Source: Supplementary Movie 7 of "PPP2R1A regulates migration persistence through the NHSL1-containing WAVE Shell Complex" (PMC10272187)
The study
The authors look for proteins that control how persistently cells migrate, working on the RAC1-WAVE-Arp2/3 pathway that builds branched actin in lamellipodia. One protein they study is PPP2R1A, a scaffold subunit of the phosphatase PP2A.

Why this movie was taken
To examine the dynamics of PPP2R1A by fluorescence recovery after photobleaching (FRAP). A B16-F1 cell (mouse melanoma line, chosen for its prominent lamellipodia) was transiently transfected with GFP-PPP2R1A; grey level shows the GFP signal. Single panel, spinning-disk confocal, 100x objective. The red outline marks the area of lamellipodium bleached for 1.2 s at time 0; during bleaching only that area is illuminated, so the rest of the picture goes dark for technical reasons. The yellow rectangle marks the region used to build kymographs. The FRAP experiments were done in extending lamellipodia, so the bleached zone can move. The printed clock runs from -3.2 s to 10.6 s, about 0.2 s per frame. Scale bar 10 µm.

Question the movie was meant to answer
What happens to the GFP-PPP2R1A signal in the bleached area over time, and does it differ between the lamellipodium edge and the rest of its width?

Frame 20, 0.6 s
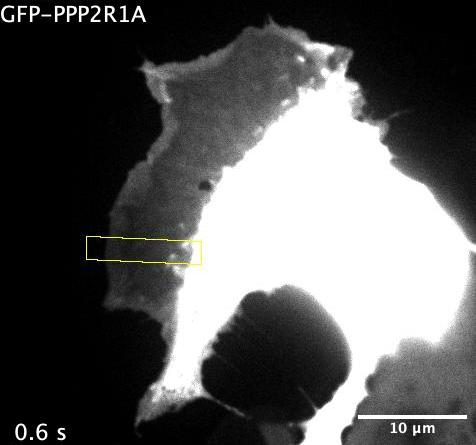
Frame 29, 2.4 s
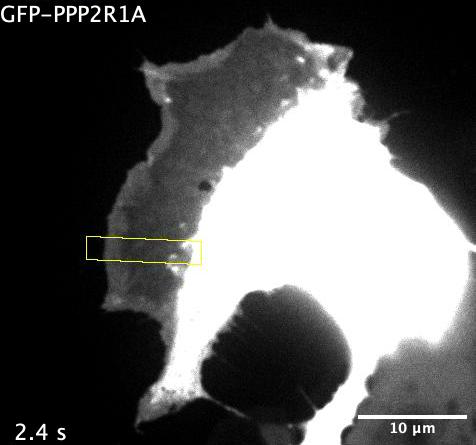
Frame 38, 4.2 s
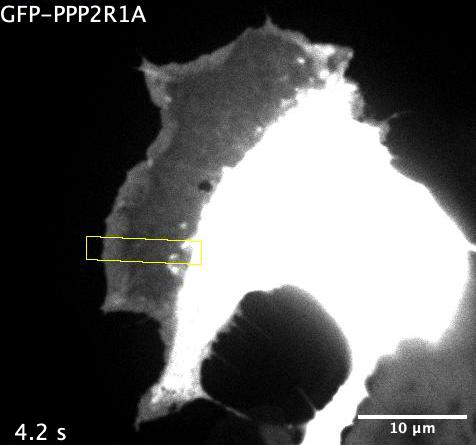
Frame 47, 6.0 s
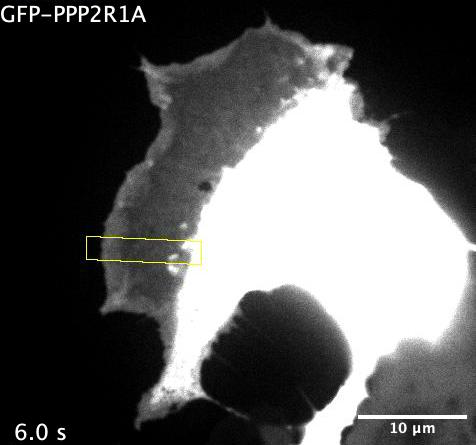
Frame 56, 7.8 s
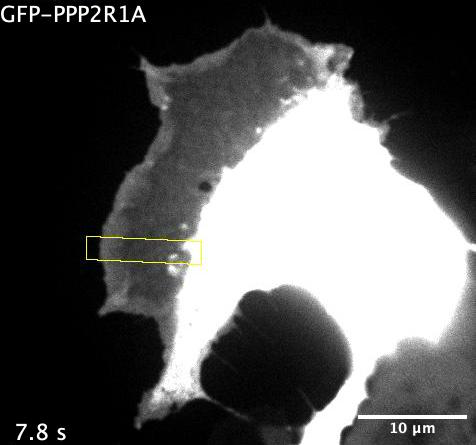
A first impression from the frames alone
Recovery starts evenly, then splits: PPP2R1A near the membrane keeps rising after the rear has levelled. Seen: the band refills across its width until about 4 s. The rear then levels off while the front 0.8 µm keeps gaining to the end and becomes about a quarter brighter than the rear, with no sharp tip line and no dark strip drifting rearward. The distant unbleached front stays nearly level, so the gain is local. Known: proteins built into lamellipodial actin renew from the tip, while soluble ones refill broadly. Inference: there may be two pools, a fast exchanging one throughout the lamellipodium and a slower one near the membrane, perhaps PP2A scaffold bound to WAVE-related complexes or loaded onto new network. Restoration of the old front-weighted profile and edge thickening remain alternatives.

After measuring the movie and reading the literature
Bleached cell front brightens late at its rim
In one crawling cell, after a strip of its front was bleached, the PP2A scaffold protein returned evenly for about four seconds and then kept rising mainly in the outermost micrometre, but one of six unbleached stretches of the same edge brightened in the same way and the other bleached cell did not, so two populations of the protein are not shown.

The test that would decide the cause cannot be run: no FRAP movie has a volume marker or free GFP, and the only other FRAP movie, of a different cell, does not repeat the effect (0 of 1). What follows concerns one cell.

The bleached strip lies in a thin, bright band of lamellipodium that keeps advancing. Measured at right angles to the moving edge, GFP-PPP2R1A first refills front and rear together. From about 4 s to the end, the front 0.8 µm gains 10-20%, while the rear, 0.9-1.45 µm back, stays level in four of five blocks and gains 11% in the fifth. The front/rear ratio rises in 5 of 5 bleached blocks. Horizontal profiles show the same, in 60 of 66 rows. So the reader's description is right, though 'a quarter brighter' is the upper end.

Is it recovery? Only 1 of 6 unbleached blocks of this cell gains as much at its front, but that one looks just like the bleached ones: front up 14%, rear flat, ratio 1.08 to 1.26. The ratio also rises in two further unbleached blocks. Front gain differs between bleached and unbleached blocks (p = 0.02); the ratio change does not (p = 0.13). In the two unbleached cells of movies 5 and 6, ratio rises of this size are common within 10 s and go with the ARPC1B or NHSL1 channel. Local network density or edge thickness can therefore make the split.

A slow network-bound pool remains possible. The shortfall against pre-bleach is even at 4 s and later shrinks at the front, clearly in two of three blocks. The gain boundary drifts rearward by about 0.2 µm in two of three blocks and is still in the third. The paper's immobile fraction of about 0.2 would fit such a pool. But edge advance does not predict front gain row by row.

The paper calls recovery homogeneous and equal at edge and width. Its curves stop near 6.4 s with the edge slightly below the whole band, before most of the split. The late phase is thus unreported. The nearest outside result is actin in the same cell line, where monomer refills fast and filaments renew from the tip.

I hold the observation as real in this cell. Ordinary lamellipodium renewal or edge densification is likeliest (about 55%), a second pool possible (about 35%), special retention by NHSL1 unlikely, since the gain is a micrometre wide and not a tip line.

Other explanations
1. Two PPP2R1A pools, one fast everywhere and one slow, carried by the network and renewed at the tip (about 35%). For: 5 of 5 bleached versus 1 of 6 unbleached blocks with front gain of 1.10 or more; deficit relative to pre-bleach is even at 4 s (front/rear 0.78/0.80, 0.81/0.79, 0.70/0.75) and later shrinks at the front (0.90, 0.99, 0.82) while the rear stays 0.87, 0.82, 0.74 (the upper block barely differs); the gain boundary moves rearward from 7 to 9 px and 8 to 10 px in 2 of 3 blocks; the paper's mean immobile fraction is about 0.2. Against: boundary static in 1 of 3 blocks and similar in unbleached rows 100-118 (11-13 px); edge advance does not predict front gain by row (Spearman 0.15, p = 0.22); 0 of 1 other FRAP movie.
2. Slow pool held at the membrane by NHSL1/WAVE Shell Complex (about 5%). Against: the gain is a zone about 1 µm wide, no tip line; movie 8 shows no late PPP2R1A rise at the edge.
3. Tracking, display or compression artefact (about 5%). Against: seen with horizontal and edge-normal measurement. Weakness: 8-bit compressed movie; an inferior mask lost it in 3 of 5 blocks.

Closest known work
PMC10272187 (source, opened): same cell; fast homogeneous recovery plus an immobile fraction. New here: only the front-weighted phase after about 5 s, in this one cell.
PMC2652108 (opened), nearest outside paper: EGFP-actin FRAP in B16-F1 lamellipodia; monomer refills the band quickly, filaments renew only from the tip. Same two-phase spatial logic, different protein and a clear tip wave. Left as new: whether a PP2A scaffold does this weakly, not established here.
PMC9252579 (opened at FRAP passages): actin turnover model; no PP2A.
PMC13582894 (opened at FRAP passages): EGFP-actin FRAP for network assembly; no PP2A.
PMC8478917 (not opened, search result only): NHSL1 and the WAVE complex at protruding lamellipodia.
PMC2265112 (tried, not in the open collection).
No search result described two-phase PPP2R1A recovery.

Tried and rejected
- First sector analysis of movies 5 and 6 used a wrong scale; discarded, redone in a check.
- Early yellow-box profiles caught the yellow line; corrected in checks.
- Horizontal 12-line groups: front gain 1.15 in 7 bleached vs 1.04 in 11 unbleached groups (p = 0.007), ratio change 0.096 vs 0.042 (p = 0.13); boundary group row 200 (ratio change -0.21) and adjacent row 188 (-0.03) were left out, and both go against the split. One unbleached group had the largest front gain of all (1.27).
- Distance-transform masks: split in 2 of 5 bleached blocks, mask faulty; replaced by a check.
- Edge advance as predictor: no link with front gain; weak link with front/rear gain ratio (0.31, p = 0.01).
- A recovery boundary moving clearly rearward: 2 of 3 blocks, about 0.2 µm only.

